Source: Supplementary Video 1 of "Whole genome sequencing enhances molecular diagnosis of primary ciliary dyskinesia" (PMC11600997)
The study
The authors recruited eight children and young adults with a clinical diagnosis of primary ciliary dyskinesia (PCD), an inherited disorder of motile cilia, sequenced their whole genomes, with parents where available, and compared the genetic findings with clinical tests of the cilia.

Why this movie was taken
High-speed video microscopy of nasal brush biopsies is one of the diagnostic tests for PCD, used to assess ciliary beat pattern and frequency. The supplement lists cases 1, 2 and 4, all with variants in DNAH5, a gene for an outer dynein arm heavy chain. The image is greyscale transmitted light, with no fluorescent marker. The first frame is labelled HG-001 DNAH5 (case 1); the last usable frame shows a different field without a readable label, so the clips seem to follow one another, but which case it shows is unsure. No healthy control is mentioned. Frame rate, playback speed and scale are not given; many frames are repeats.

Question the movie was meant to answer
What, if any, movement do the cilia on these patients' nasal cells show, and does it differ between clips?

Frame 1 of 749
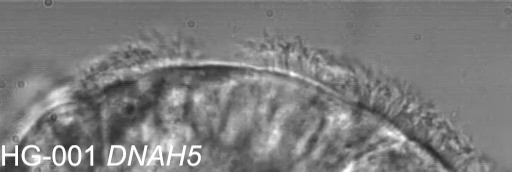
A strip of nasal epithelium, brushed from the patient in case 1, has curled so that its apical surface faces the medium, with columnar cell bodies packed beneath. Ciliated cells in such tissue normally carry a couple of hundred motile cilia each. Inside each cilium, dynein motors anchored on the nine microtubule doublets use ATP to slide neighbouring doublets, and the axoneme turns that sliding into bending. Outer dynein arms supply most of the power and set beat frequency, typically around 10 per second or more in healthy nasal cells; coordinated across cells, the strokes carry mucus toward the throat. DNAH5 is a heavy chain of those outer arms, so the movie asks what motion remains when it is altered; inner arms could still drive some.

These cells have built cilia: a dense fringe projects from the apical border in two stretches, so ciliary assembly has not failed outright. The fringe is sparse or absent at the crest between them, perhaps over non-ciliated cells, cilia lost in brushing, or cilia out of focus. Many shafts look upright or splayed rather than swept together, but one still cannot distinguish stalled cilia from beating ones caught mid-stroke; later frames must show whether the shafts change position.

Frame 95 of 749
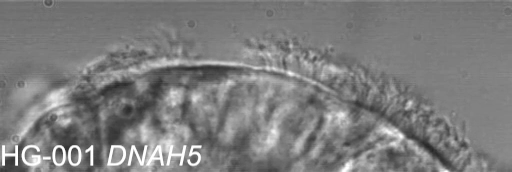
The cilia in case 1 are not rigidly frozen, but they change slowly and slightly, and part of the change is not theirs. The whole strip jitters, slides by less than a tenth of the fringe's height and turns by about half a degree, carrying cell bodies and cilia together. With that shared motion allowed for, the cell bodies look the same while free shafts on both sides of the bare crest tilt one way over tens of frames: those of the shorter stretch curve away from the crest, and the facing shafts lean over toward it. The dense stretch further along changes least. From one moment to the next the fringe hardly alters, with no stroke and return.

Inner arm dyneins might bend the axonemes weakly, and in other patients DNAH5 cilia are mostly immotile or only flicker [PMC11003934]. A slow tilt shared by two separate stretches on a moving strip could equally come from fluid drag, or look larger because the focal plane shifts, so active bending is only a possibility. Specks stay put while the strip moves beneath them, so they lie outside the sample and cannot show whether fluid flows.

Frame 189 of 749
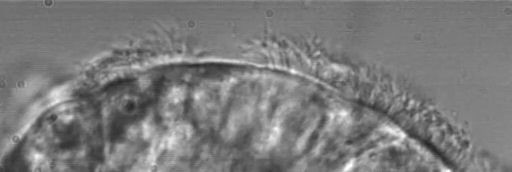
The free cilia at the crest of case 1 make one slow swing and still no stroke. On both sides of the bare crest, shafts stand up by about 20 degrees toward the middle of this interval, some on the shorter stretch splaying toward the crest, and by its end they lean again the way they did before. The earlier lean was therefore one position in a slow fluctuation. One shaft that had splayed over the crest is no longer upright at the end, when a low profile lies along the border there; it may have folded down or left the focal plane. Along the denser stretch the tips only regroup, with no shared tilt passing from cell to cell.

The strip also keeps moving as a unit, sliding by about a tenth of the fringe's height while its small turn reverses. The cell bodies otherwise keep their pattern, so the shafts do change relative to the tissue. Because both sides tilt together, and over tens of frames, fluid or tissue movement explains the swing at least as well as weak inner-arm sliding. Neither would be expected to move mucus well. The label has gone, but these are the same cells, so this is still case 1.

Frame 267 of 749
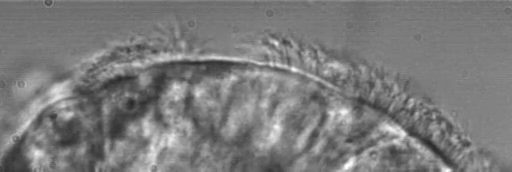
The cilia in case 1 now change even less. The free shafts of the shorter stretch slant away from the bare crest at first, then a few stand more upright and splay again, returning to a pose seen earlier. Across the crest, the facing shafts stay curved toward it while their tips merely regroup. No shaft makes a power or recovery stroke, and no shared tilt spreads along the dense stretch. The strip itself goes on drifting, so that over the clip it has slid by about a fifth of the fringe's height with its cilia riding along.

Across this clip the shafts never repeat a position at a regular interval, which makes a brief pause in otherwise normal beating less likely. In another movie of the same study, cilia from a patient with DNAH11 variants do sweep back and forth, returning about every 28 frames, so that kind of motion would show here. The axonemes of case 1 hold their bends and probably lack the outer-arm force to drive and reverse a stroke. What little they do may be weak inner-arm sliding, passive drift or a change of focus.

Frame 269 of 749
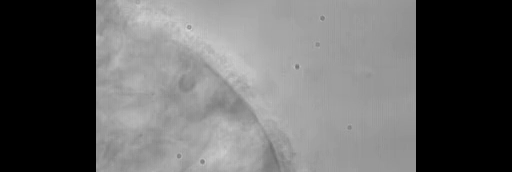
The movie has cut to a different piece of nasal epithelium, so the change from the last frame is a change of sample and not something the cilia did. No label identifies the patient; it is probably the next listed DNAH5 case, but a second field from case 1 cannot be excluded.

These cells too have built cilia: a fringe follows much of the curved apical border, with the cell bodies beneath. That fits DNAH5's role, since outer dynein arms power the axoneme but are not generally needed to assemble it. The fringe looks short and matted and seems to thin out partway along the border, possibly where cilia are sparse, lost in brushing or out of focus. Low contrast blurs the individual shafts, so their apparent shortness may not be real.

One view cannot show whether these cilia are still, twitching or beating; what matters next is whether the fringe shifts against its fixed bases.

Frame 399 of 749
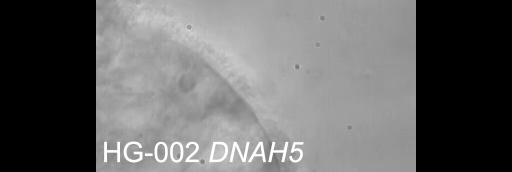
The cilia on this strip, now identified as HG-002 and so presumably case 2, show no resolvable movement: the matted fringe keeps its height, outline and even the same grainy clumps along the apical border, while the cell bodies beneath hold still. Beating cilia out of phase with one another would be expected to keep rearranging that texture. The fringe changes no more than the cell bodies do, so even the slow changes of lean seen in case 1 are not evident here.

These axonemes have probably lost most outer-arm force, and any inner arms do not bend them visibly. In cultured cells from other patients with DNAH5 truncations, inner arms are partly lost as well [PMC12310455], which could contribute. The contrast with case 1 need not mean less working protein: case 1's strip was drifting and could have had its cilia dragged, whereas this one is steady. Adhering mucus or tangled shafts could also hold cilia in place. Weak contrast could hide fine tip twitches, and many successive frames are near copies, so complete immotility is likely but not proven. The label also rules out a second field from case 1.

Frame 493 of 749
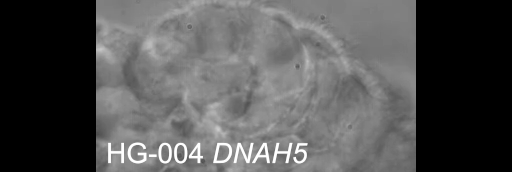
The cilia of case 2 stayed still until their clip ended: the matted fringe kept the same clumps against a steady apical border, which strengthens the earlier reading of immotility, though near-copied frames and tangling remain caveats. The movie then cuts to nasal epithelium from HG-004, presumably case 4, so the new tissue shape is a change of patient.

These cells have also built cilia, which line the outer surface of a rounded, folded cluster and stand as separate short shafts along its flank. All three DNAH5 samples therefore have cilia, consistent with a defect in driving the axoneme more than in assembling it. The short stretch seen so far shows no sweep or shared tilt, but it is too brief to separate stillness from weak twitching.

The same specks persist across cases 2 and 4, so in these two clips they lie in the optics and say nothing about fluid flow.

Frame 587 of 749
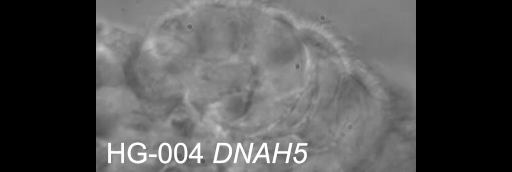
The cilia of case 4 show no sweep or twitch over this interval. Along the flank of the folded cluster, the short shafts keep nearly the same lean, spacing and height above the apical border; one or two free tips become more distinct, gradually and without any return movement. The whole cluster slides by a small fraction of a cilium's length against the fixed specks, and cilia and cell bodies go together, so most of the change is tissue drift and not ciliary work.

This resembles case 2 more than the slow changes of lean in case 1. Because many shafts here stand separately, matting is a less likely explanation for their stillness than it was in case 2. The axonemes probably lack enough outer-arm force to bend visibly, and any remaining inner-arm activity does not make up for it. Low contrast or poor sample health could still hide or suppress weak twitching, so complete immotility remains probable, not proven.

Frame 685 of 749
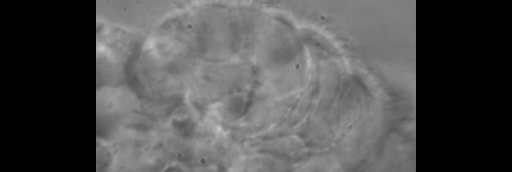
The cilia of case 4 remain without beating. Along the flank of the folded cluster most separate shafts keep the same lean and spacing, and no bend or shared tilt passes along the apical border. A few free tips shift or sharpen a little over a hundred frames or so, far too slowly and without reversal to be a stroke. The cluster keeps sliding the same way as before, still by a small amount, and cilia and cell bodies ride together; the gradual change at the tips may therefore be focus or drag and not work by the axoneme. The label has gone, but this is the same tissue, so the unlabelled field late in the movie belongs to case 4.

Longer stillness makes a chance run of matching beat phases less likely. It fits axonemes with too little outer-arm force to start a visible bend, as in case 2. Stillness alone cannot show whether the outer arms are missing or present but inactive; that would need electron microscopy or DNAH5 staining. Low contrast still leaves room for very fine twitching.

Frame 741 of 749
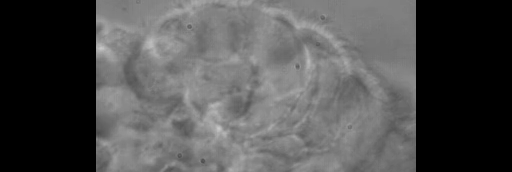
The cilia of case 4 stay without beating to the end of the clip. The separate shafts along the flank of the folded cluster keep their lean and spacing, the cluster's slow slide stops and slightly reverses, and the fringe changes no more than the cell bodies beneath it. Those faint changes give no sign of cell activity.

Across the three patients, the cells built cilia but none showed a stroke: those of case 1 changed lean slowly and without rhythm on a drifting strip, while those of cases 2 and 4 showed next to no motion of their own. This fits DNAH5 loss leaving axonemes short of outer-arm force, with inner arms at most bending them weakly. Such cilia would be expected to clear mucus poorly, though transport was not seen here. The difference in case 1 may be passive, from fluid or tissue movement, or may reflect residual protein or sample health; without a healthy control the movie cannot separate these.

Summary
In healthy airway cilia, outer dynein arms supply most of the power that slides microtubule doublets and bends the axoneme into strokes that carry mucus. DNAH5 is a heavy chain of those arms. All three patients' nasal cells had built cilia, so assembly did not fail outright, but none showed a stroke.

In case 1 (frames 1–267), the whole strip drifted by about a fifth of the fringe's height and turned by under one degree, carrying its cilia. Relative to the tissue, free shafts beside the bare crest also changed lean slowly: tilted by about frame 80, more upright near 145, tilted again by 190. The change had no rhythm, and no tilt travelled along the fringe. Case 2 cilia (frames 269–461), a low-contrast matted fringe, showed no resolvable movement. Case 4 cilia (from frame 463), many standing separately, rode with a slight drift of their cluster; a few tips shifted gradually, but none beat.

Weak outer-arm force probably explains the missing stroke. Inner arms might cause the small bends in case 1, but drag or focus could too. Mucus transport was not seen.

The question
The movie answers mostly: none of these cilia beat. The study's supplement calls all three static, and other DNAH5 cilia are mostly immotile or only flicker [PMC11003934]. The clips differ in degree: case 1 shafts change lean slowly (compare frames 81, 145 and 193), whereas case 2 (269–461) and case 4 (463–749) show almost none. The late unlabelled field belongs to case 4, because it matches the labelled tissue at frame 587.

The study's DNAH11 movie shows what residual beating looks like: its case 7 cilia sweep back and forth about every 28 frames. No such cycle appears here. Playback speed is unknown, so frames cannot be turned into seconds. Active bending in case 1 is not separated from passive movement. Near-copied frames in case 2 and low contrast in cases 2 and 4 could hide fine twitching, and without a healthy control sample damage remains possible.

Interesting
First, free shafts on both sides of case 1's bare crest tilt the same way and stand up again at about the same time. A shared cause such as fluid drag on the drifting strip fits better than independent weak beating. Confidence is moderate for the shared tilt and low for its cause. Imaging under controlled and reversed flow, or after ATP depletion, would separate these.

Second, case 1's crest looks bare or nearly so throughout its clip. It could hold non-ciliated cells, or cells that lost cilia through inflammation or brushing. Confidence is moderate that visible cilia are sparse, low on why; a focus series and staining for acetylated tubulin, basal bodies and secretory-cell markers would test it.

Third, case 4's separate shafts do not beat, so tangling is an unlikely cause, and inner arms alone evidently do not drive them. In other patients with DNAH5 truncations inner arms are partly lost too [PMC12310455], which may be why. Confidence is low. DNAH5 and inner-arm staining, electron microscopy, repeat imaging after culture and ATP reactivation of permeabilised cilia would test protein loss against poor sample health.

